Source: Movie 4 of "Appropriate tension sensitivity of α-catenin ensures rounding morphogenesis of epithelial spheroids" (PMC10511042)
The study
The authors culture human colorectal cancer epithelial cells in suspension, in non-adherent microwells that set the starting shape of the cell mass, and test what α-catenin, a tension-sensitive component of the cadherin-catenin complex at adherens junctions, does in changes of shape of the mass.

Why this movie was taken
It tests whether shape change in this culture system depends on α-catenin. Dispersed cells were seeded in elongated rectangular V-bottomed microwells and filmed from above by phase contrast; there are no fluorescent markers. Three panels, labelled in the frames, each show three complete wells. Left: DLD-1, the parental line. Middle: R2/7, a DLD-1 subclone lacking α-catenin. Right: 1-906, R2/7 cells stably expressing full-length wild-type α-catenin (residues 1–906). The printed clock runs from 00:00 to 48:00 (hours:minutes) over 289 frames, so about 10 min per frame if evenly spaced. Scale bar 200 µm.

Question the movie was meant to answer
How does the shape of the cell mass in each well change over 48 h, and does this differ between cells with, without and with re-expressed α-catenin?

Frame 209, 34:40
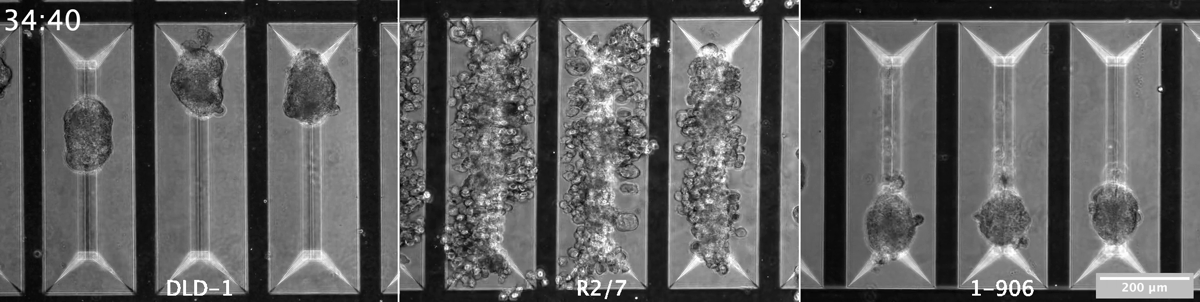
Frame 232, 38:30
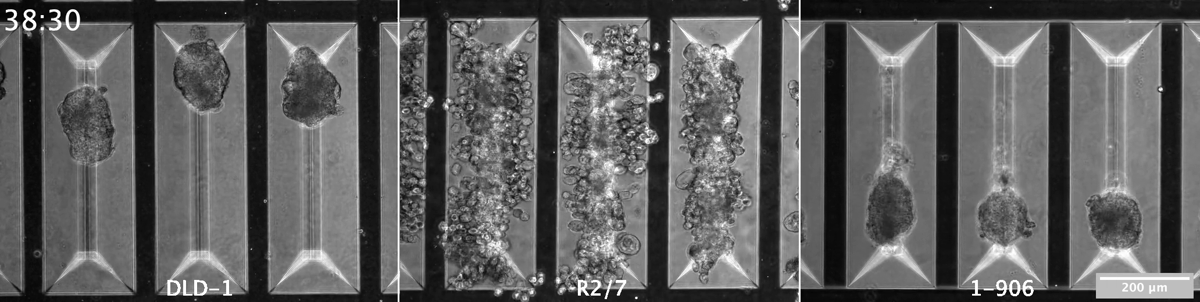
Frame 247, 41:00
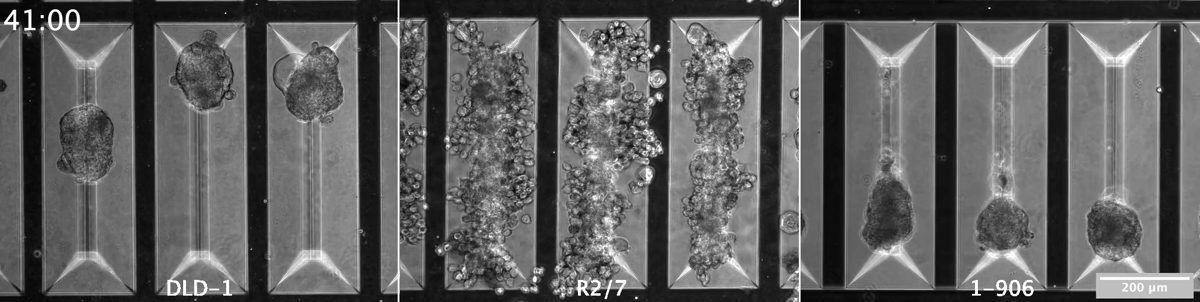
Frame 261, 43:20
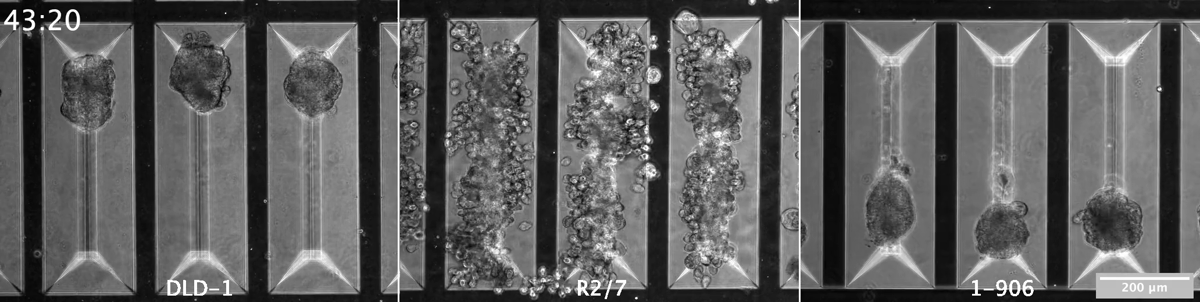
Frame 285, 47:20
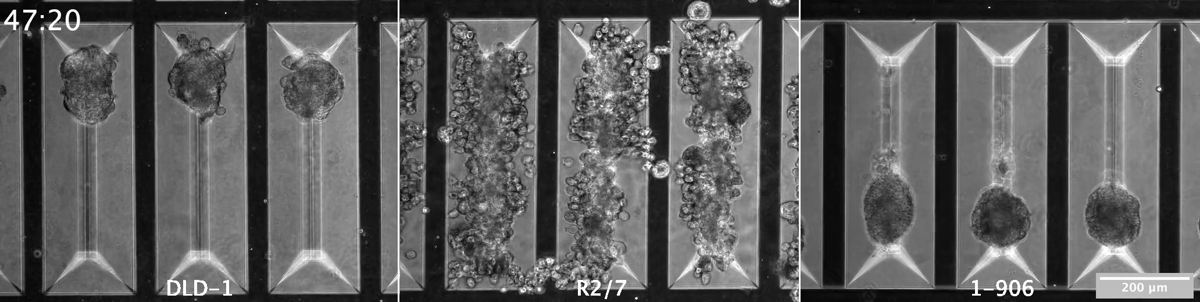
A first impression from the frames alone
Transparent thin-walled blisters inflate and collapse on a compact mass. Seen: a clear pocket enlarges to about 50 by 85 µm by 41:00 and collapses by 42:20; a second, smaller one beside it flattens by about 43:20. Established: colorectal epithelial cells can transport ions and water and form domes or lumens. Inference: a sealed, pumping outer layer forms a cavity whose pressure exceeds what its wall or junctions can hold. It appears only after shape relaxation has ended, suggesting a later step in epithelial maturation. A giant bleb from a dying cell is less likely at this size.

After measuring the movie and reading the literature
Clear fluid blister swells and collapses on spheroid
One ball of colon cancer cells in suspension raised a clear, thin-rimmed blister about 80 by 40 micrometres, which dented and emptied within about an hour while a smaller pocket opened beside it and then flattened; why it filled and emptied was not tested.

What cannot be tested here comes first: no membrane, nuclear, polarity, death or dextran signal and no transport inhibitor exists in this phase-contrast movie, so the cause of filling and emptying is inferred. A complete broad swell-and-collapse was seen once: 1 of 9 wells here, and 0 of 5 other movies, most of them sparsely sampled.

The event itself is real. On the right parental DLD-1 mass a small clear window, visible by 38:30, grows into a thin-rimmed dome. Traced area rises from about 500 to 2,480 µm² by 40:30, holds until 41:20 (maximum extent about 82 by 43 µm), and falls to 356 µm² by 42:10. Its interior is as bright as medium, unlike the granular mass. The rim dents before the mass rolls at frame 253, so it loses content rather than merely turning away. A second pocket opens just below at 41:30, peaks near 840 µm² and flattens by about 43:20. Rolling at frames 239 and 244-247 confounds the growth curve.

The best reading is fluid collected beneath an outer epithelial layer, then lost. The source paper shows a tight-junction network on the outside of L344P spheroids, and colorectal cancer colonies in suspension can be apical-out. Inward transport could then lift the skin, as monolayers lift into domes. The pocket would be basal fluid, not the apical lumen first suggested. The size, tens of cell volumes by rough geometry, argues against one cell's bleb.

Several findings count against it. The mass was triangular before and rounded during and after the event, so this is not a step that follows rounding. A clear stalked vesicle sat on the same mass at 8-13 h. R2/7 cells, without α-catenin, carry one of about 50 by 40 µm. A bubble on a 1-906 mass ended as debris, as a dying cell would. DLD1 is reported as non-lumen-forming in Matrigel. The single-cell and passive-peeling rivals therefore stay open.

The nearest repeat is a broad pocket in 1 of 3 L344P wells of Movie 6, without a seen collapse; Movie 5 is equivocal; Movies 3, 7 and 9 are weak negatives. Fig. S3, the figure for this movie, skips these hours, and the passages read do not describe a blister. I score it a new case of a known kind, doming, on one free tumour cell mass. Sideways transfer of fluid to the second pocket is possible but unsupported beyond timing: the summed area falls.

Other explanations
1) Giant bleb, vacuolated or dying cell/vesicle, about 0.20. For: the 1-906 well 2 bubble (about 38 µm) appears within one frame at f257 and is dark debris at f266; R2/7, without α-catenin, carries a clear ovoid vesicle of roughly 50 x 40 µm for hours. Against for the focal case: broader base, larger size, flattening into a smooth edge with no debris at f261-264. Missing test: membrane and death markers.
2) Passive peeling of a surface layer, or medium trapped as the mass rolls and rounds, about 0.15. For: rolling at f239, f244-247 and f253 and a change of shape in the same hours. Against: enlargement between rolls (f240-243), then a plateau, then a dented rim. Missing test: transport inhibitors, dextran.
3) A constant pocket turning in and out of profile, or focus, about 0.05. Against: rim dents and area falls from 2,562 to 916 µm² before the f253 roll.

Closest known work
Nearest opened: PMC10690596 (passages): epithelial domes enclose fluid that apicobasal transport collects under a monolayer, lifting it off the dish. Same: clear fluid pocket under a presumed epithelial layer. Differs, and what is left as new: here a pocket on a free DLD-1 cell mass in suspension, one swell-and-collapse with a second pocket opening alongside.
PMC6519031 (opened, passages): colorectal cancer colonies in suspension are apical-out and often lack central lumens; DLD1 is non-lumen-forming in Matrigel with serum. No blister dynamics in the passages read.
PMC10511042 (source, opened, passages and figures): surface tight junctions; no blister in what was read.
Abstracts only, not opened: PMC13405224 and PMC6391775 (apical-out spheroids, enteroids), PMC8610992 (suspension cysts), PMC8664257 (Hydra inflation-deflation cycles).

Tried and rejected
Duplicate or spliced frames: rejected. Pure rotation or focus: rejected for the collapse phase, retained as a confound for growth. "Needs α-catenin": not claimed; clear vesicles occur in R2/7 and the count of broad blisters (1 of 3 DLD-1 against 0 of 3 R2/7 and 0 of 3 1-906) cannot support it. "Only after rounding ended" / a maturation step: rejected for this mass. Automatic segmentation was not used because the rim merges with the bright well corner.

